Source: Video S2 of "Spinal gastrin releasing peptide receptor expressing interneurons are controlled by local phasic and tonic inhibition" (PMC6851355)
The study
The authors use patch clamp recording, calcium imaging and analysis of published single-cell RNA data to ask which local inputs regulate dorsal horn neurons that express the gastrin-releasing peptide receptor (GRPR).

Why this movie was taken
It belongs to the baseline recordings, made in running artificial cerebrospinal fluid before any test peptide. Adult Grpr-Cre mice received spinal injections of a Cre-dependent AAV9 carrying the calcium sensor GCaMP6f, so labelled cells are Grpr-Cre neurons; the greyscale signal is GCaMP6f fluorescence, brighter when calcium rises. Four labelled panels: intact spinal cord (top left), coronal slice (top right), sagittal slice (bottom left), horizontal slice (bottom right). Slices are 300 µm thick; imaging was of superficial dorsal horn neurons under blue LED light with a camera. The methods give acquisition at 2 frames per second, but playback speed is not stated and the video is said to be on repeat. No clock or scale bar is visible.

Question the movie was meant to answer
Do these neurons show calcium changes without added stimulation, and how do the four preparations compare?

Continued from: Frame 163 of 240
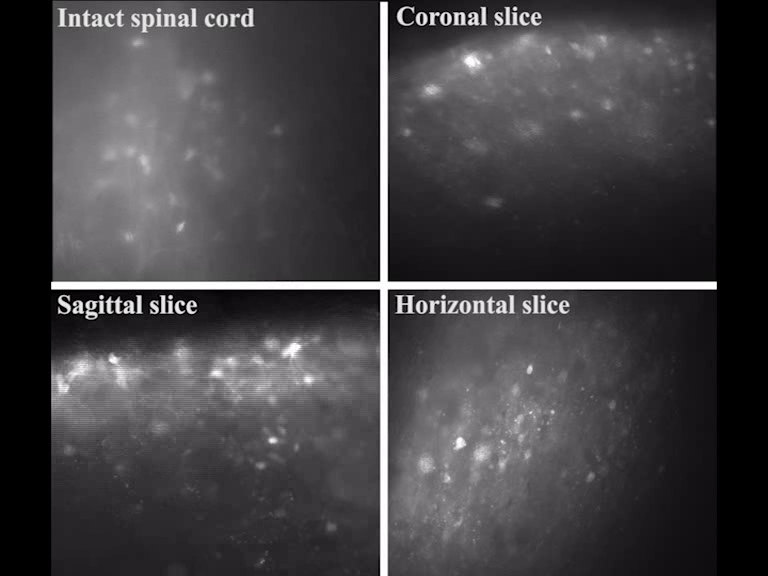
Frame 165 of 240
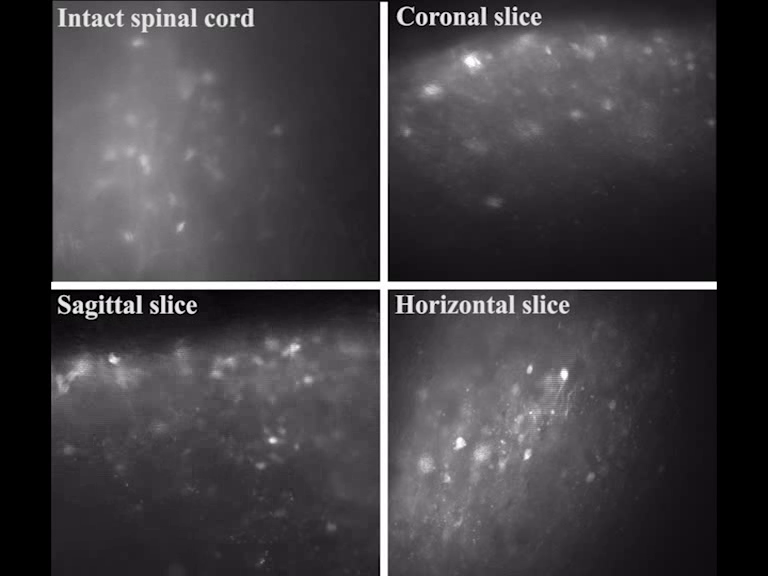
The superficial sagittal GRPR neurons are already clearing calcium from their fifth shared burst, within two frames of its peak. The soma partway along the dorsal edge drops most, and the thin processes and neuropil around it fade with it, while the end cluster and far soma dim but stay elevated. This repeats the short volley seen after the fourth burst, so even a burst that started in steps ends within about the same time across the group.

In the horizontal slice, two separated neurons switch on together, starting at frame 164. By 165 the upper one is very bright and has filled long, thin processes running toward the main group, and the lower one, within that group, is brighter too. This is the clearest paired onset there so far and suggests shared excitation or a connection between them, though one coincidence could be chance. Coronal and intact-cord neurons hold steady.

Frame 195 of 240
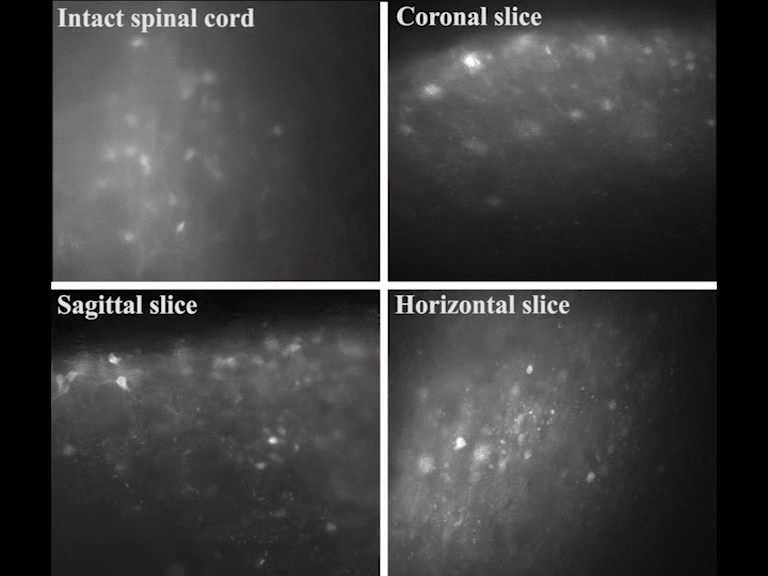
The probable long-process sagittal GRPR neuron enters a long discharge on its own, while the group stays quiet after its fifth burst. It is dim at frame 175, bright by 180–184 and still bright at 195, with calcium filling fine processes along the edge and deeper. The far soma has faded and does not rise again, so sustained firing in this cell needs no visible group burst. Intrinsic plateau firing or persistent private input could maintain it.

In the horizontal slice, the paired neurons separate: the upper one has lost most of its calcium by 170, whereas the lower holds until about 178 and then dims. Any shared trigger therefore did not set a common duration. The outlying neuron that flared several times before fires again from about 168. Its neurite clears by 180 and its soma declines through 195, again fitting faster extrusion from thin processes. The main-group neuron that had held calcium since about 80 finally returns to baseline by about 188, ending the longest discharge in the slice.

The deep coronal neuron fades by about 170 and fires a shorter discharge at about 187–193. The small superficial coronal neuron fires at 176, still near its usual interval. Intact-cord neurons hold steady.

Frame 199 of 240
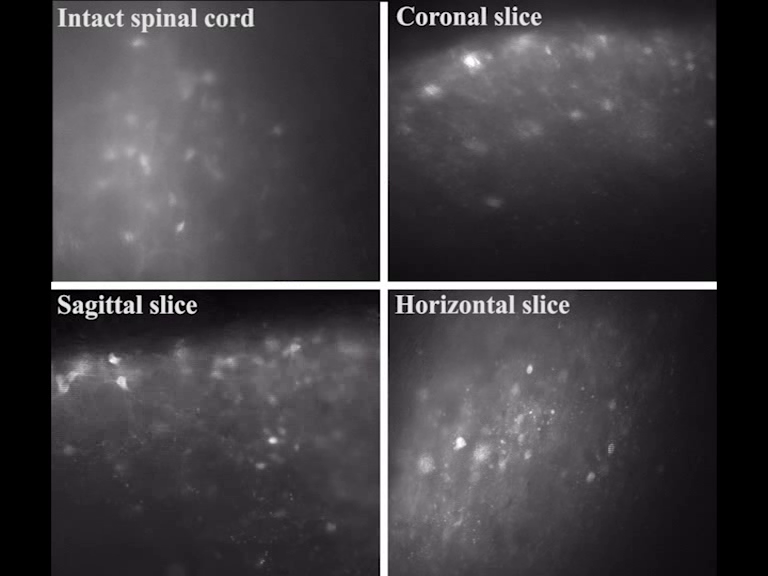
The superficial sagittal GRPR neurons fire together a sixth time, about 34 frames after the last burst. The end cluster, the soma partway along the dorsal edge, the far soma and a slightly deeper one begin rising together at frame 196, and the cluster and its neuropil are very bright by 197. Fine processes and neuropil then dim by 198–199 while the cluster stays elevated, the same short volley as before. The large stagger of the fifth burst is absent, but the partway and far somata reach their peaks slightly before the cluster again. The cluster thus tends to be last, either because it is recruited later or because its calcium keeps building for longer.

The probable long-process cell stays bright throughout and changes little. Its discharge began well before this burst, and the volley does not end it, so whatever stops the group probably does not silence every cell. A nearly saturated sensor could hide extra spikes there.

The deep coronal neuron brightens again by 198–199, and the horizontal neuron neighbouring the outlying one switches on at about 199 after a long pause, each in a separate recording. Intact-cord neurons hold steady.

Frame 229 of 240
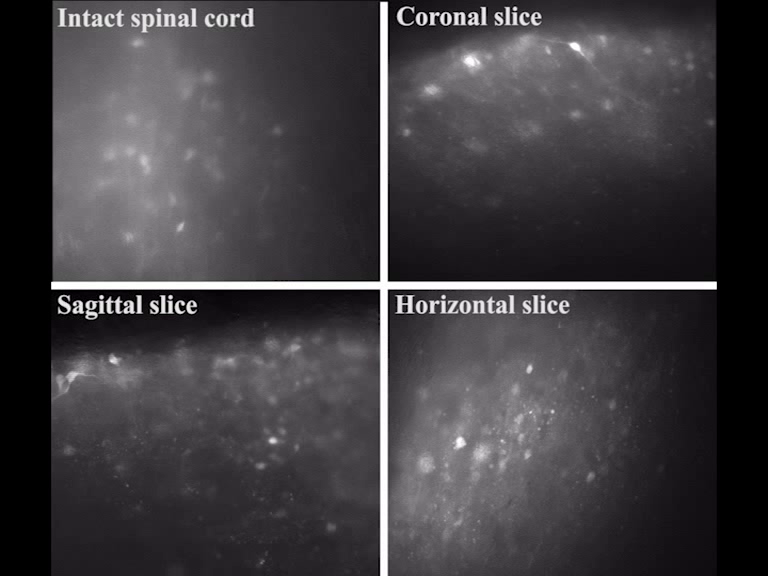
Two neighbouring sagittal GRPR neurons exchange activity after the sixth shared burst has died away. The soma below the edge neuron, active since about 180, dims from about 206 and loses its signal by 219. The end-cluster neuron instead drops close to baseline within about six frames of the burst, then climbs again on its own from about 210, peaks near 217 and keeps its soma and thick process along the edge filled with calcium through frame 229. Its long discharge is therefore a new event, not a tail of the burst. With the other soma dark, the thick process clearly belongs to the end-cluster cell, while the finer long processes belong to the below-edge cell. Plateau firing or private input could sustain either; no further group burst is apparent, though a small soma deeper in the slice brightens alone at about 228.

In the coronal slice, the superficial neuron with the deep-running process begins rising again by about 217 and by 229 fills that process and a thin one along the surface. The deep coronal neuron fades by 209 and fires again at about 219–226; the small rhythmic neuron fires at 200 and 226. Two neighbouring horizontal neurons are bright at 204; one is dark by 209, while the other peaks and then declines, so their discharges differ in length. Intact-cord neurons hold steady.

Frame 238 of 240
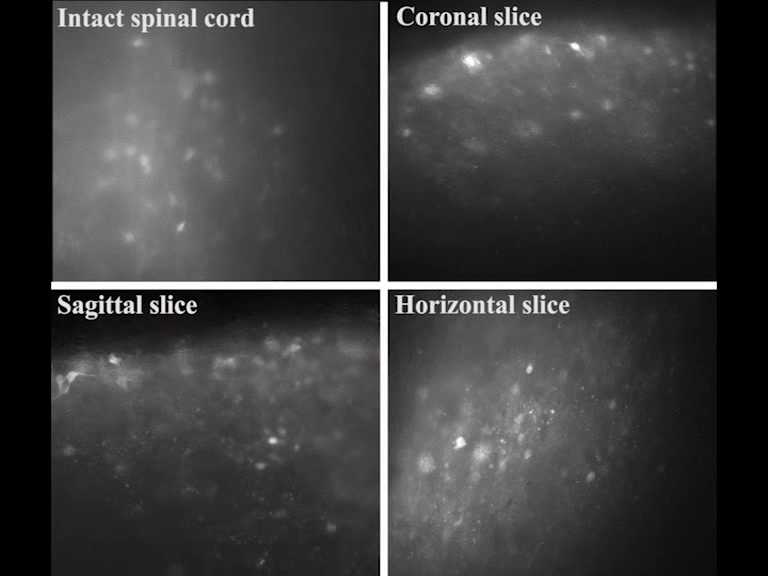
The superficial coronal GRPR neuron is winding down its latest discharge. Its deep-running process and the thin one along the surface lose most of their signal by about frames 233–235, while the soma dims more slowly and is still bright at 238. This again fits faster calcium extrusion from thin processes. A tiny, elongated signal appears well below the dense band at about 235 and persists; the same spot lit up near 95 and faded slowly, so it may be a short stretch of recurrently active neurite, but it is too small to assign to a cell.

In the sagittal slice, the bright edge soma, steady until now outside the bursts, loses part of its signal between frames 229 and 232 and stays dimmer until about 236. Its brightness therefore included sustained calcium from ongoing firing that has just paused, and was not all sensor load. The end-cluster neuron keeps calcium in its soma and thick process, so its solo discharge has now lasted nearly 30 frames. No seventh full burst appears, which is unremarkable because an earlier gap exceeded 50 frames. Horizontal and intact-cord neurons hold steady. Across the movie, unstimulated activity is clear in every slice, but shared recurrent bursts appear only in the sagittal one; scattering may hide activity in the intact cord.

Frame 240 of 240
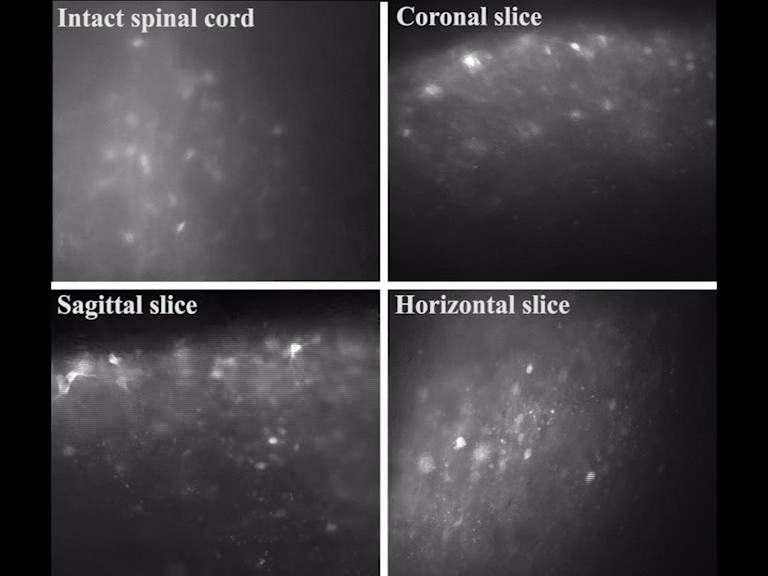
The superficial sagittal GRPR neurons fire together a seventh time just as the movie ends, about 43 frames after the sixth burst. At frame 239 the end cluster, the soma partway along the dorsal edge and the far soma jump in calcium. By 240 a thin process running deeper from the far soma has filled, and the neuropil is brighter along the edge. Frame 239 mixes two video fields, but in the newer one the partway and far somata are already near their peaks while the cluster is still climbing, as in earlier bursts. The deeper bright soma again stays flat, and the edge soma that had dimmed regains its signal, probably by joining or resuming its own firing.

The end-cluster neuron brightens further on top of its long discharge, so sustained firing neither saturated its sensor nor kept it out of the group event. That fits shared excitation added to its own or private drive, though the source remains unseen.

In the horizontal slice, the outlying neuron and one within the main group both begin brightening at 239–240. The superficial coronal neuron continues dimming, and intact-cord neurons hold steady. How this last burst ends is not shown.

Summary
Grpr-Cre neurons of the superficial dorsal horn raise and clear calcium repeatedly without added stimulus. The likely chain, known from other work, is that depolarisation triggers spikes, calcium channels open, and buffers and pumps then restore baseline. Times are frame numbers because playback speed is unknown. Cells in all three slices fire singly on their own schedules, and the same cells recur. The deep coronal neuron cycles about eight times; the superficial coronal one has long discharges peaking near 52, 135 and 229; a small superficial coronal neuron fires ten brief transients 18–26 frames apart; and one outlying horizontal neuron flares near 18, 59, 103, 147, 169 and 205. In the sagittal slice, a subset along the dorsal edge also fires together seven times, near frames 22, 76, 102, 145, 163, 197 and 239, with weaker partial events at 34 and 122. Most bursts fade within several frames, but some members fire long discharges alone: the below-edge neuron at about 180–215, and the end-cluster neuron from about 210 until the seventh burst joins it. Shared excitation probably adds to each cell's own or private drive. In the intact cord one neuron rises from about frame 8 and is back at baseline by 38; the rest stay flat.

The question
Yes, these neurons show unstimulated calcium changes, and in this movie the slices are far more active than the intact cord. Sites with strong transients number about 1 in the intact cord, 5 in the coronal, 10 in the horizontal and 20 in the sagittal slice. Compare the superficial coronal neuron at 78 and 135, the outlying horizontal neuron at 160 and 172, and the sagittal edge at 144 and 145 with the intact cord at 20 and 100. Scattering lowers sensitivity there but cannot explain everything: one transient is plainly visible against more than a dozen steady somata, and in the companion movie intact-cord neurons that are quiet at baseline light up under somatostatin. Activity therefore does not require slicing, but slicing probably raises it, perhaps through lost inhibition or cut-induced depolarisation, which this movie does not test. The comparison is limited to one field per preparation here. Repeated footage does not inflate recurrence: the slice signals dim steadily through the clip and no stretch recurs.

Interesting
First, the same sagittal subset fires together at irregular gaps of about 17–53 frames, while a deeper bright soma stays flat. The partway and far somata tend to reach peak slightly before the end cluster. I am confident of the synchrony, but not of its source. GRPR neurons are glutamatergic and synapse on one another [PMC9756441, PMC10742631], and coordinated population events are known among superficial dorsal horn neurons [PMC12206439]. Glutamate-receptor blockers should abolish the bursts if synaptic, and gap-junction blockers if electrical; repeating all slice planes across animals would test whether preserved rostrocaudal connections matter.

Second, firing modes differ between cells: near-regular brief transients in a coronal neuron and, until about 115, in a horizontal one, against long plateaus or irregular discharges in others. In other mouse dorsal horn slices most regular firing survives synaptic blockade, whereas irregular firing does not [PMC6021406]. The rhythmic cells here may thus be intrinsic pacemakers; patch recording during imaging, with synaptic blockers, would test this.

Third, neurites lose signal before somata in the outlying horizontal and superficial coronal cells. Faster extrusion by thin processes is likely, but both somata saturate the display during strong discharges, which exaggerates the lag, and in the small unsaturated horizontal event at 147 no clear difference shows. Normalised, faster imaging of soma and neurite after evoked spikes would test this.

